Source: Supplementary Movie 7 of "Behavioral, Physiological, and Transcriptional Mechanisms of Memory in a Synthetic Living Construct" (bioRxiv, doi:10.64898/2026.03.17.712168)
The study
The authors make basal Xenobots, self-propelled bodies that form from pieces of Xenopus laevis embryonic ectoderm (animal caps) without sculpting, scaffolds or genetic editing. They have no nerves or muscles; multiciliated cells are spread over the surface. The authors study how they move and test the effects of chemical stimuli on them.

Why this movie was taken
It is part of the basic description of movement and of the surrounding fluid, with no stimulus added. One Xenobot (experiments used mature, day-7 ones) is in 0.75X MMR medium with fine carmine dye particles as flow tracers, in a 1.75 mm deep glass depression slide, filmed on a dissecting microscope at 33 frames per second. No fluorescent marker is used. Left panel, 'Brightfield': the Xenobot and tracer particles. Right panel, 'Flowtrace': the recording processed so that moving particles leave streaks showing their paths. 'Rotator' is the authors' name for one of their movement classes. No clock or scale bar is visible in the frames seen; playback speed is not stated.

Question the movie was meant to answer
How does this Xenobot move, and what does the fluid around it do meanwhile?

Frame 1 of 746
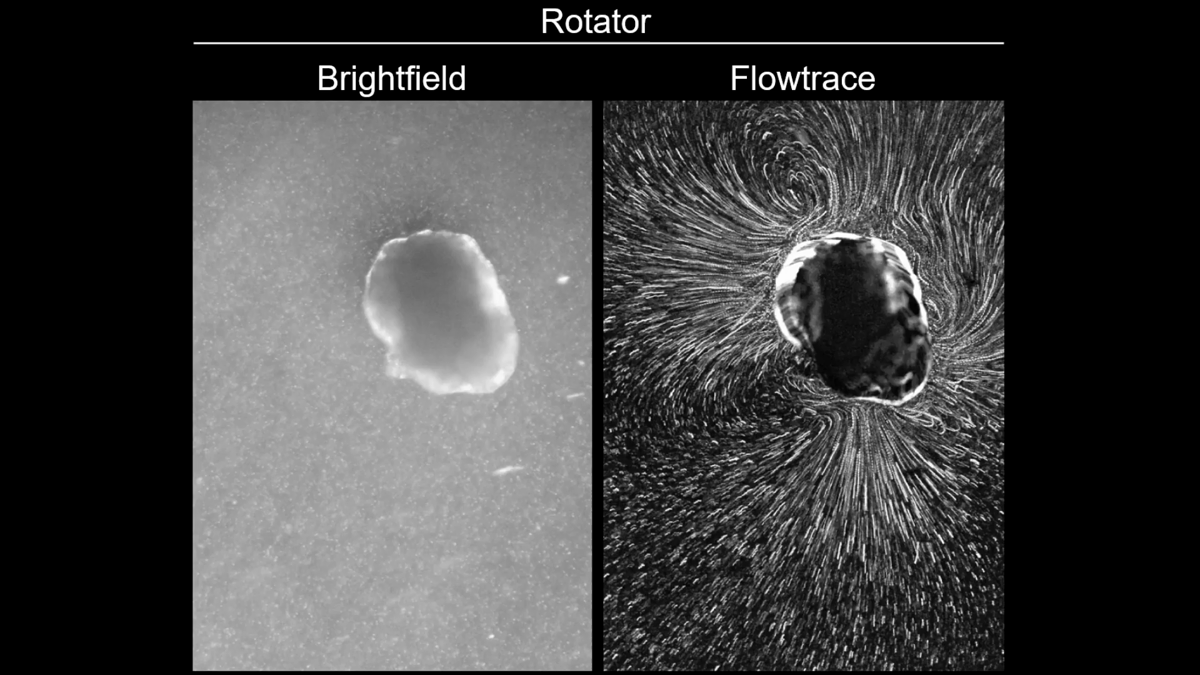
This Xenobot is a compact body of frog embryonic ectoderm that moves itself with surface cilia, since it has no muscle or nerve. In Xenopus epidermis, each multiciliated cell carries many motile cilia, whose dynein-driven beating pushes fluid along the surface; mucus-secreting cells and ionocytes normally lie between them. At this small scale viscosity dominates, so the body moves only while cilia push, and its path depends on how their forces add up: an imbalance around the body gives a net torque and turning, while a net thrust gives translation. The movie tests how that sum appears in both body motion and fluid flow, with no stimulus added.

The cilia are already working, because carmine tracers far from the body leave ordered paths. The flow is uneven: streaks fan out from one end, a large vortex sits off the opposite end, and a smaller, tighter one hugs one flank. This suggests that ciliary pushing differs in strength or direction around the surface, although single cilia are not resolved and streaks alone do not show flow direction. The body is oblong, with a notch and small knob on one side that can serve as a landmark. Its smeared, repeated rim in Flowtrace suggests it is already moving; whether it is rotating needs later frames.

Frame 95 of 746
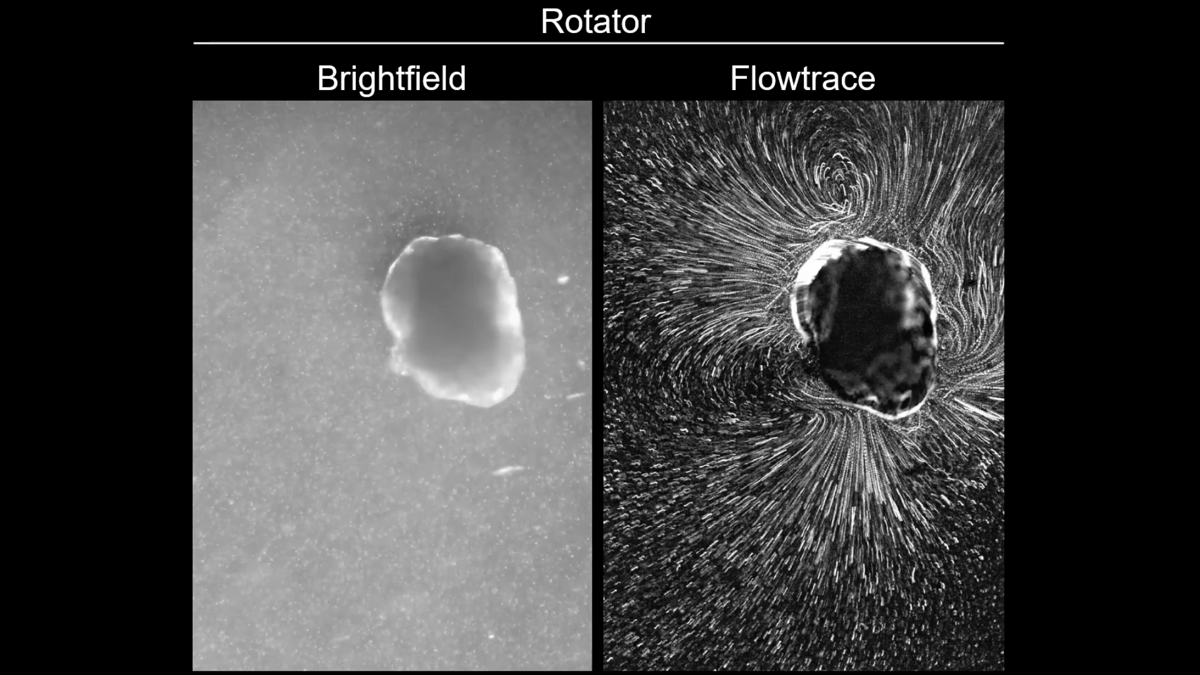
The Xenobot is turning slowly clockwise as viewed while drifting slightly, so its ciliary forces leave a net torque and only a small net thrust. The long axis turns by about 12–13° and the body centre shifts by less than a tenth of a body length, while the knob beside the notch stays almost in place, so the body swings around that side. The stationary specks rule out camera movement.

Tracers followed from frame to frame in the unprocessed view now give the flow its direction. Water is drawn in over the broad shoulder between the notch and the vortex end, and leaves as three outflows, one at each end and one from the flank opposite the notch. The outflowing tracers move several times faster than the body centre. Cilia on different stretches of surface therefore probably push in different directions, parting and meeting to give inflow and outflow. The large vortex turns between the inflow and the outflow at its end, and moves around with the body by a similar angle. A current in the dish could carry the body, but would not readily explain a pattern that follows its orientation.

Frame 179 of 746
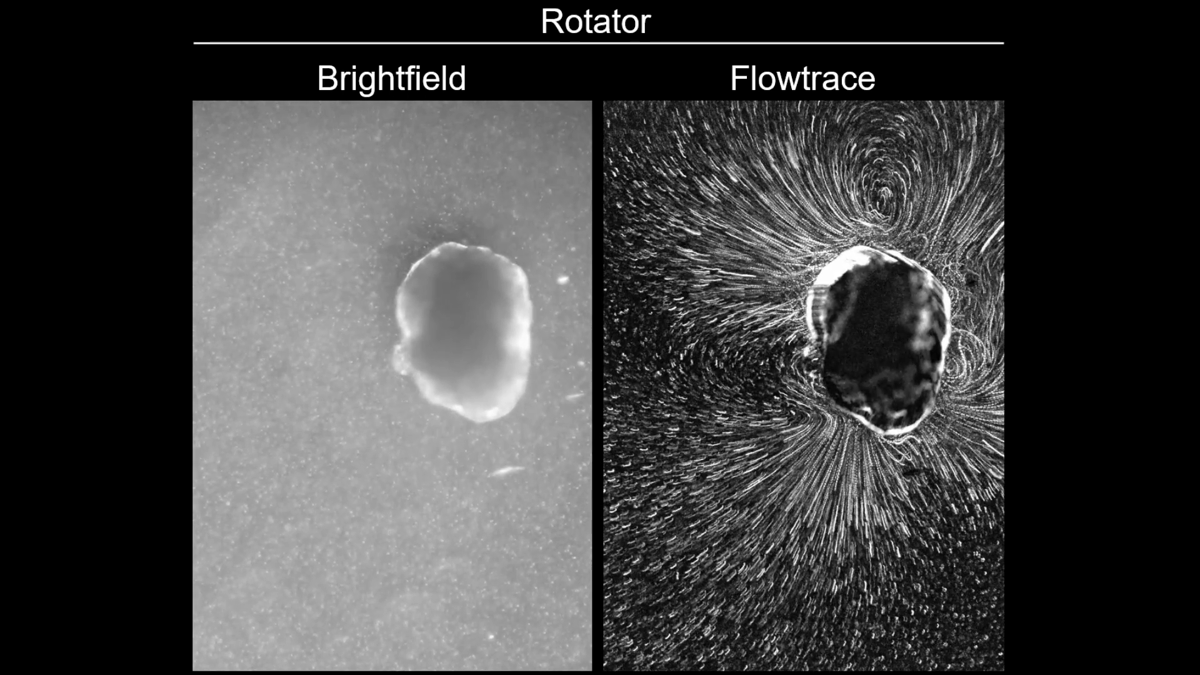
The Xenobot keeps turning clockwise at about the same pace, another 12°, so the ciliary torque is holding steady. It is still pivoting off-centre: the knob stays almost where it was while the body centre shifts by nearly a tenth of a body length, so spin and drift combine into a swing around the knob side. An uneven distribution of ciliary force could produce this pairing of torque and net thrust. Light contact between the knob and the dish could also hold that side back, and the frames cannot exclude it.

The large end vortex swings round by a similar angle, and the flank vortex moves along with its own stretch of surface while its closed loops become clearer. This strengthens the case that the flow is set by where the ciliated cells sit and how they push. Beside the notch, short streaks mark slow water lying between the inflow on one shoulder and the outflow from the nearby end. Tracers circle weakly clockwise there, so the slow zone is the centre of water returning from outflow to inflow, although locally weak cilia could add to it.

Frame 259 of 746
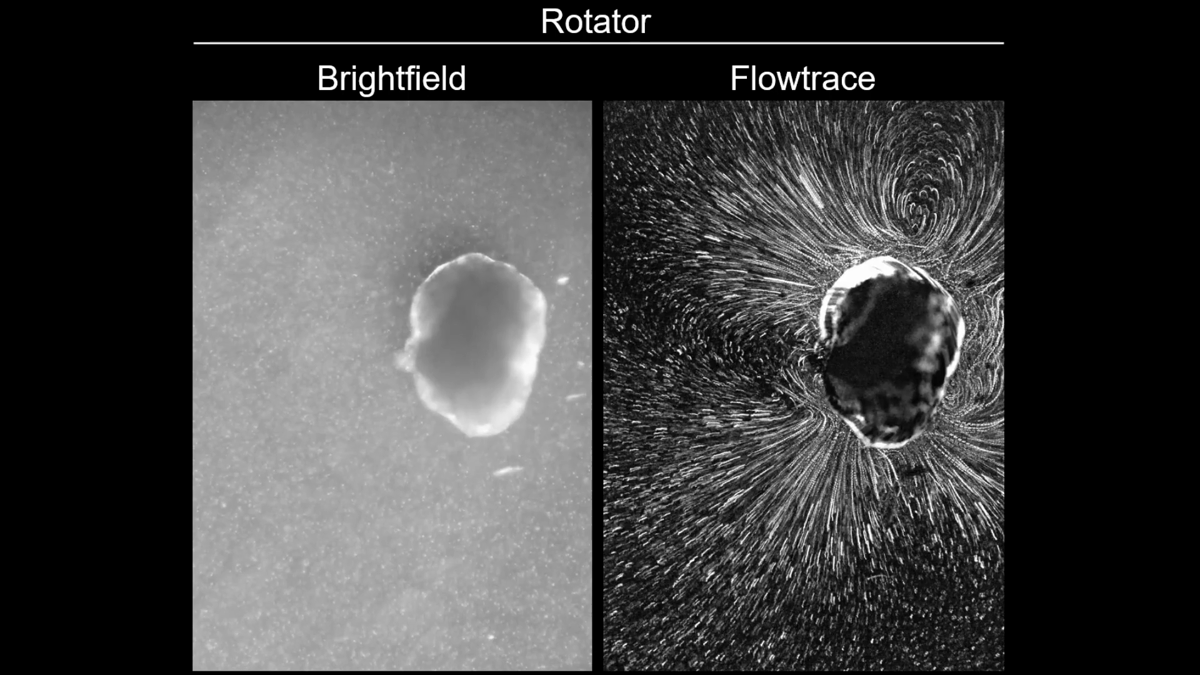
The Xenobot keeps turning clockwise, by roughly another 11°, while its centre drifts nearly a tenth of a body length. The ciliary forces therefore still sum to a persistent torque plus a small thrust, with no pause or reversal and no clear change of pace.

The knob now shifts too, moving with the body against the stationary specks by a few hundredths of a body length. That weakens the earlier idea that dish contact pins this side: spin and drift partly cancel there, which would keep it slow without any anchor.

The large end vortex swings by about as much as the tissue and stays at a similar distance from its end, again as expected if the surface pattern of ciliated cells sets the flow. The flank vortex slides round with its stretch of surface. Its outer arcs loosen, but small closed loops remain against the tissue, where tracers curl between the flank outflow and the surface. A local change in beating could loosen the arcs, but so could a slight tilt of the body or flow leaving the focal plane. The slow zone beside the notch persists.

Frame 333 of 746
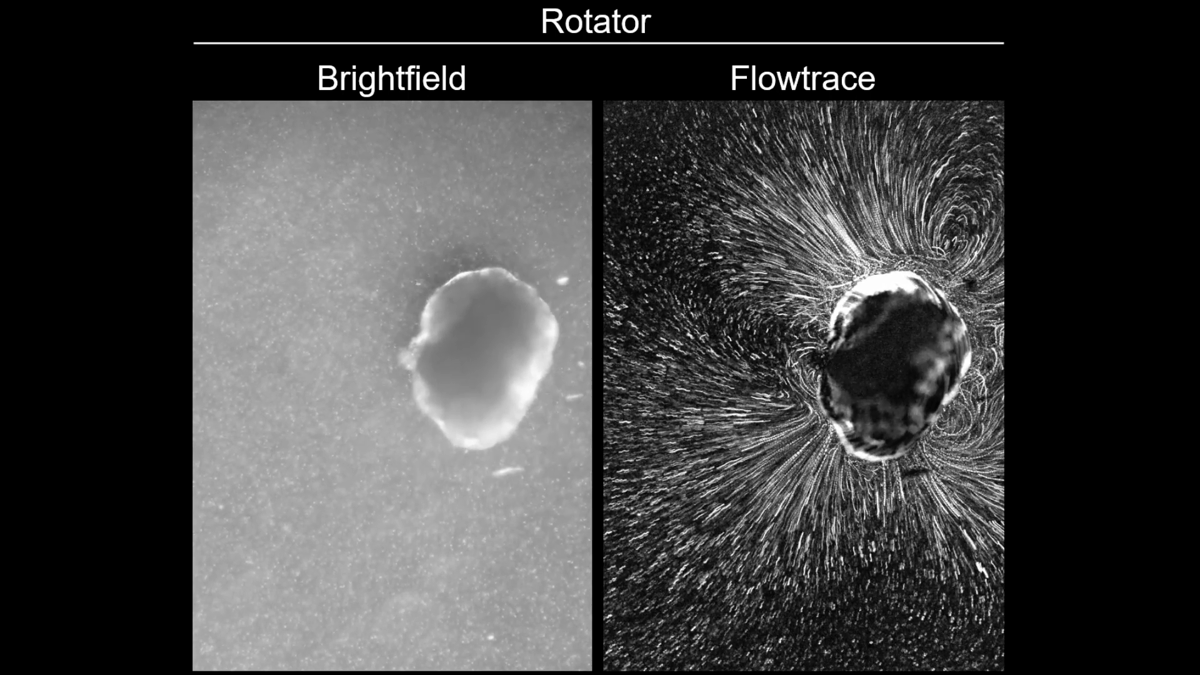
The Xenobot keeps turning clockwise, by roughly another 12°, and because this interval is shorter the turn is now about a fifth faster than before. Its ciliary torque, or its balance against drag, has therefore risen slightly while carrying the body through a little over 45° without pause or reversal. The body centre again drifts nearly a tenth of a body length while the knob barely moves, as expected where the swing of that side cancels the drift; this does not require an anchor, though it cannot rule out light contact.

The large end vortex swings by about the same angle and keeps its distance from the tissue, and the slow zone beside the notch rotates too. The flow pattern is therefore still tied to the surface, presumably through the arrangement of multiciliated cells. The flank vortex shows wider, clearer loops against its stretch of surface again. That argues against a lasting loss of beating there; a slight tilt or a brief local change in beating remains possible.

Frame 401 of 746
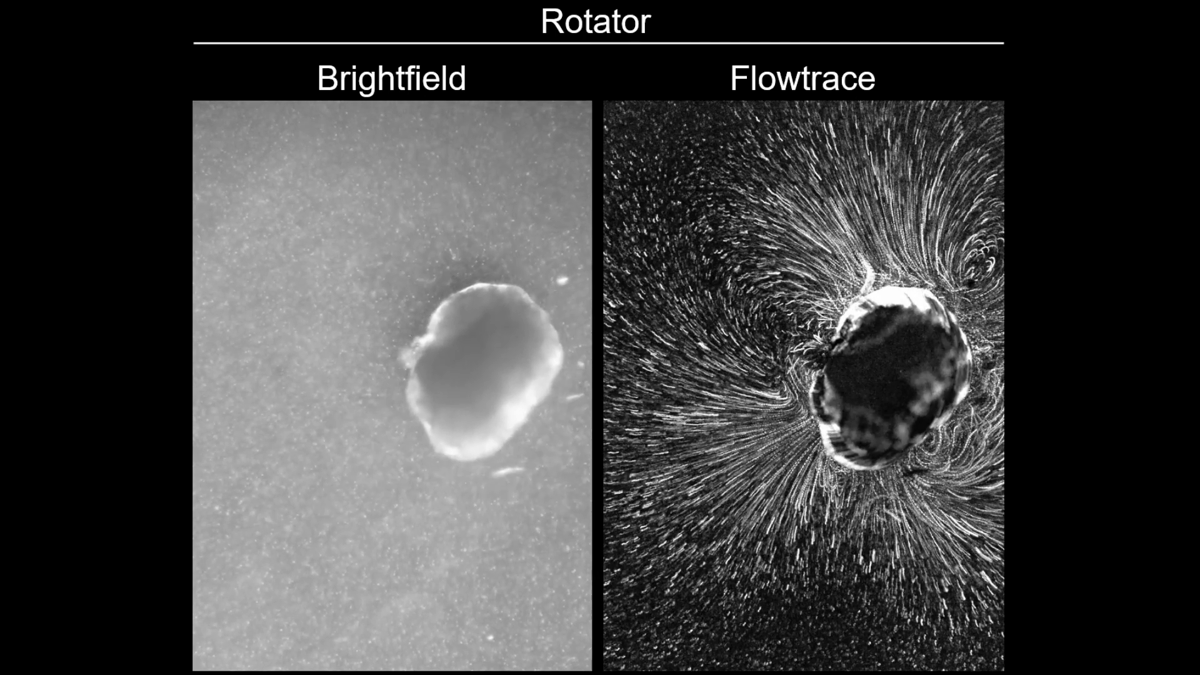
The Xenobot turns clockwise by roughly another 11–12°, keeping its slightly quicker pace, so its ciliary torque has now carried it through almost 60°. Its centre again drifts by somewhat less than a tenth of a body length. The knob stays almost in place as the notch moves up the flank, which still fits rotation and drift cancelling there.

The large end vortex swings round by about as much as the tissue, keeping a similar distance from it. Over the shoulder between notch and vortex end, a small clump, probably dye or debris, is drawn in toward the tissue with the surrounding tracers, leaving a bright streak that ends in a hook near the surface. The hook is therefore mainly this clump's path, bending as it comes under the influence of flow along the surface.

The flank vortex keeps a small closed loop next to the tissue while its outer arcs become wavy, and the turn stays even. Its changes are therefore probably local, from beating, tilt or focus, and too small to alter the summed torque noticeably.

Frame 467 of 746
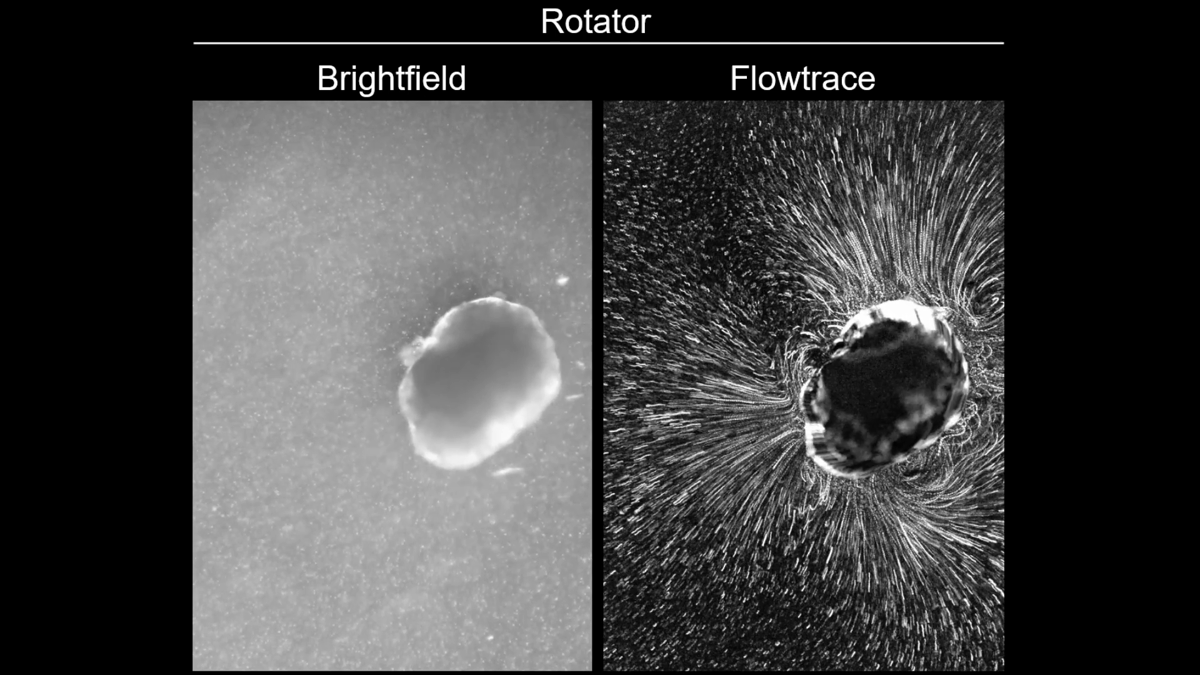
The Xenobot keeps turning clockwise at an even pace, by roughly another 12°, so its ciliary torque has now carried it through about 70°. Its centre drifts by less than a tenth of a body length, and the large end vortex stays close to its place relative to the tissue, again tying the flow to the surface pattern of ciliated cells.

The clump shows how water meets the shoulder: it closes on the rim around frame 431, slides briefly along it toward the notch and is then lost against the tissue. From about frame 459 a faint lump appears on the same shoulder and creeps along the rim toward the vortex end. It may be the same clump carried across the surface, or another one. Cilia there probably draw water inward and sweep it along the tissue, and the hook fades once the clump has gone.

Beside the notch, small curls form close to the knob while the broad, weak clockwise circulation outside them continues. A local ciliary imbalance, tilt or the changing body angle could explain the curls; the steady turn argues against a general change in beating.

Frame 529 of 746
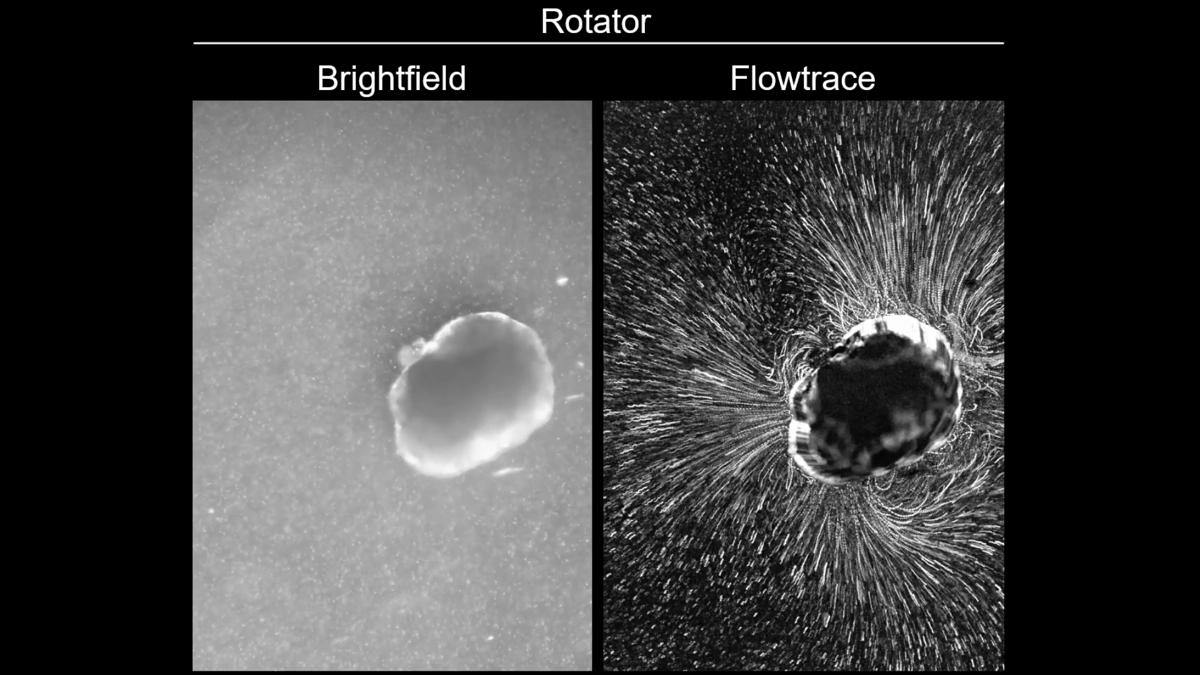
The Xenobot keeps turning clockwise, by roughly another 10°, so its summed ciliary torque has now turned it through about 80° without pause or reversal. Its centre again drifts by less than a tenth of a body length and the knob hardly moves, so the same pairing of spin and thrust persists.

The vortices on the side away from the knob swing round with the tissue, as does the slow zone beside the notch, still tying the flow to the surface pattern of ciliated cells.

Off the vortex end, a hazy tracer band reaches away from the body. It lies along the outflow that tracers have shown at this end from the start, so it probably marks material being carried out and not a new stream. Upstream, a clump slides along the inflow shoulder, lifts off the rim around frame 501 and drifts round toward the same end. It could be the clump drawn in earlier, although that one was out of sight for a while. The movement fits cilia sweeping water along the tissue from inflow to outflow.

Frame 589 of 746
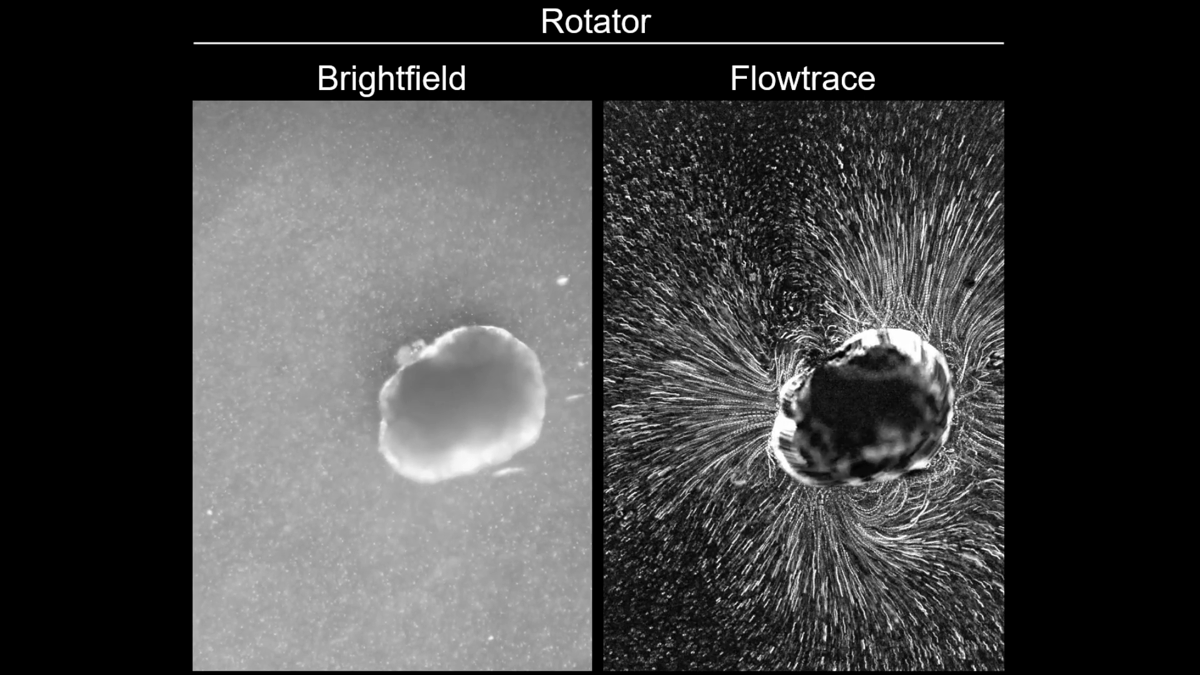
The Xenobot keeps turning clockwise, by roughly another 10°, so its ciliary torque has now carried it through about 90° without pause or reversal. Its centre drifts by less than a tenth of a body length while the knob again hardly moves, and the vortex on the side away from the knob swings round with the tissue.

The clump now completes its course: it rounds the vortex end, comes close to the rim near frame 543, and is carried straight outward by frames 549–561. Material that arrives over the shoulder can thus be swept past the tissue and expelled at the end, as the tracer directions suggest. The hazy band there fades, so it was a passing load in a continuing outflow.

Just outside the notch, tracers draw small closed loops around a nearly still centre, making the weak clockwise circulation already present there easier to see. Distant streaks waver across the whole field because the water sways together by a small amount while the stationary specks stay put; slight vibration is more likely than altered beating.

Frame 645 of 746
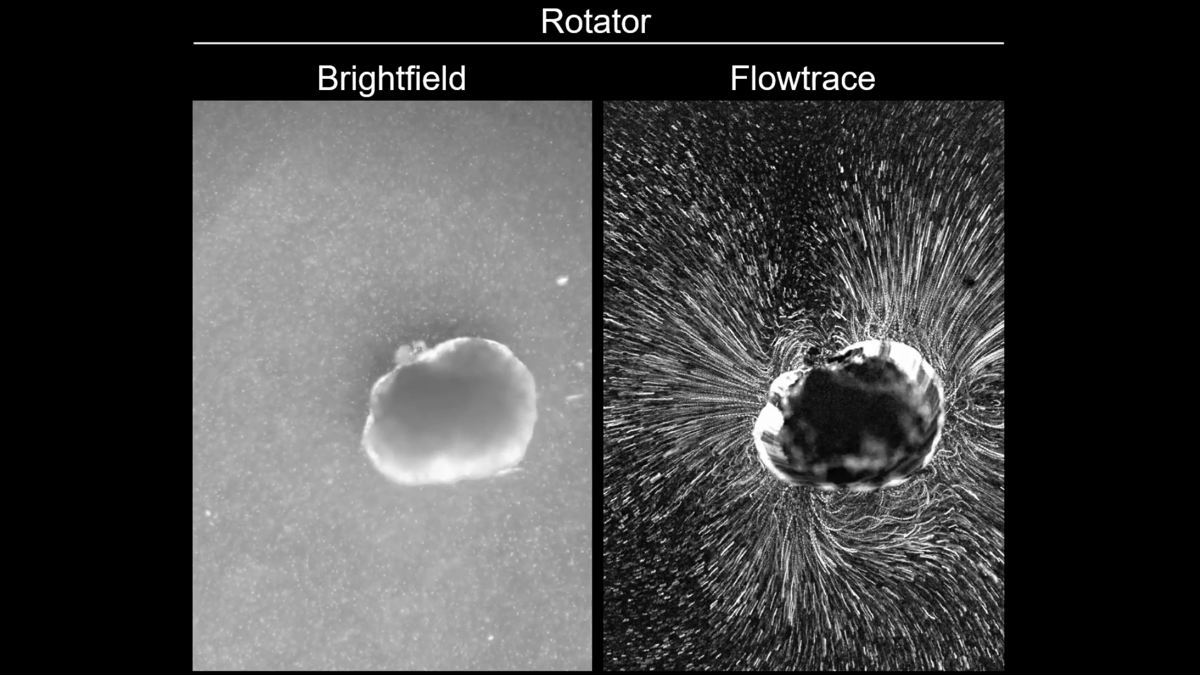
The Xenobot keeps turning clockwise, by roughly another 10–12° in a still shorter interval, so its torque has carried it through just over 100°. Frame for frame it now turns about a third faster than in the first intervals, and its centre moves faster as well, while the knob again stays put. Ciliary driving has therefore strengthened, or drag has fallen, without a change in the direction of turn.

The vortex on the side away from the knob again moves round with the tissue. Outside the notch, the smallest loops become less obvious, but tracers still circle clockwise around the same slow centre. Close in, they arch around the knob, carrying water from the inflow shoulder past the notch toward the outflow at the nearby end. The slow zone is thus a lasting circulation between inflow and outflow, with the knob perhaps deflecting the stream along its inner edge.

Opposite the notch, curls persist beside the flank outflow with only small changes. Distant streaks straighten across the whole field as the sway of the water subsides, supporting vibration as its cause.

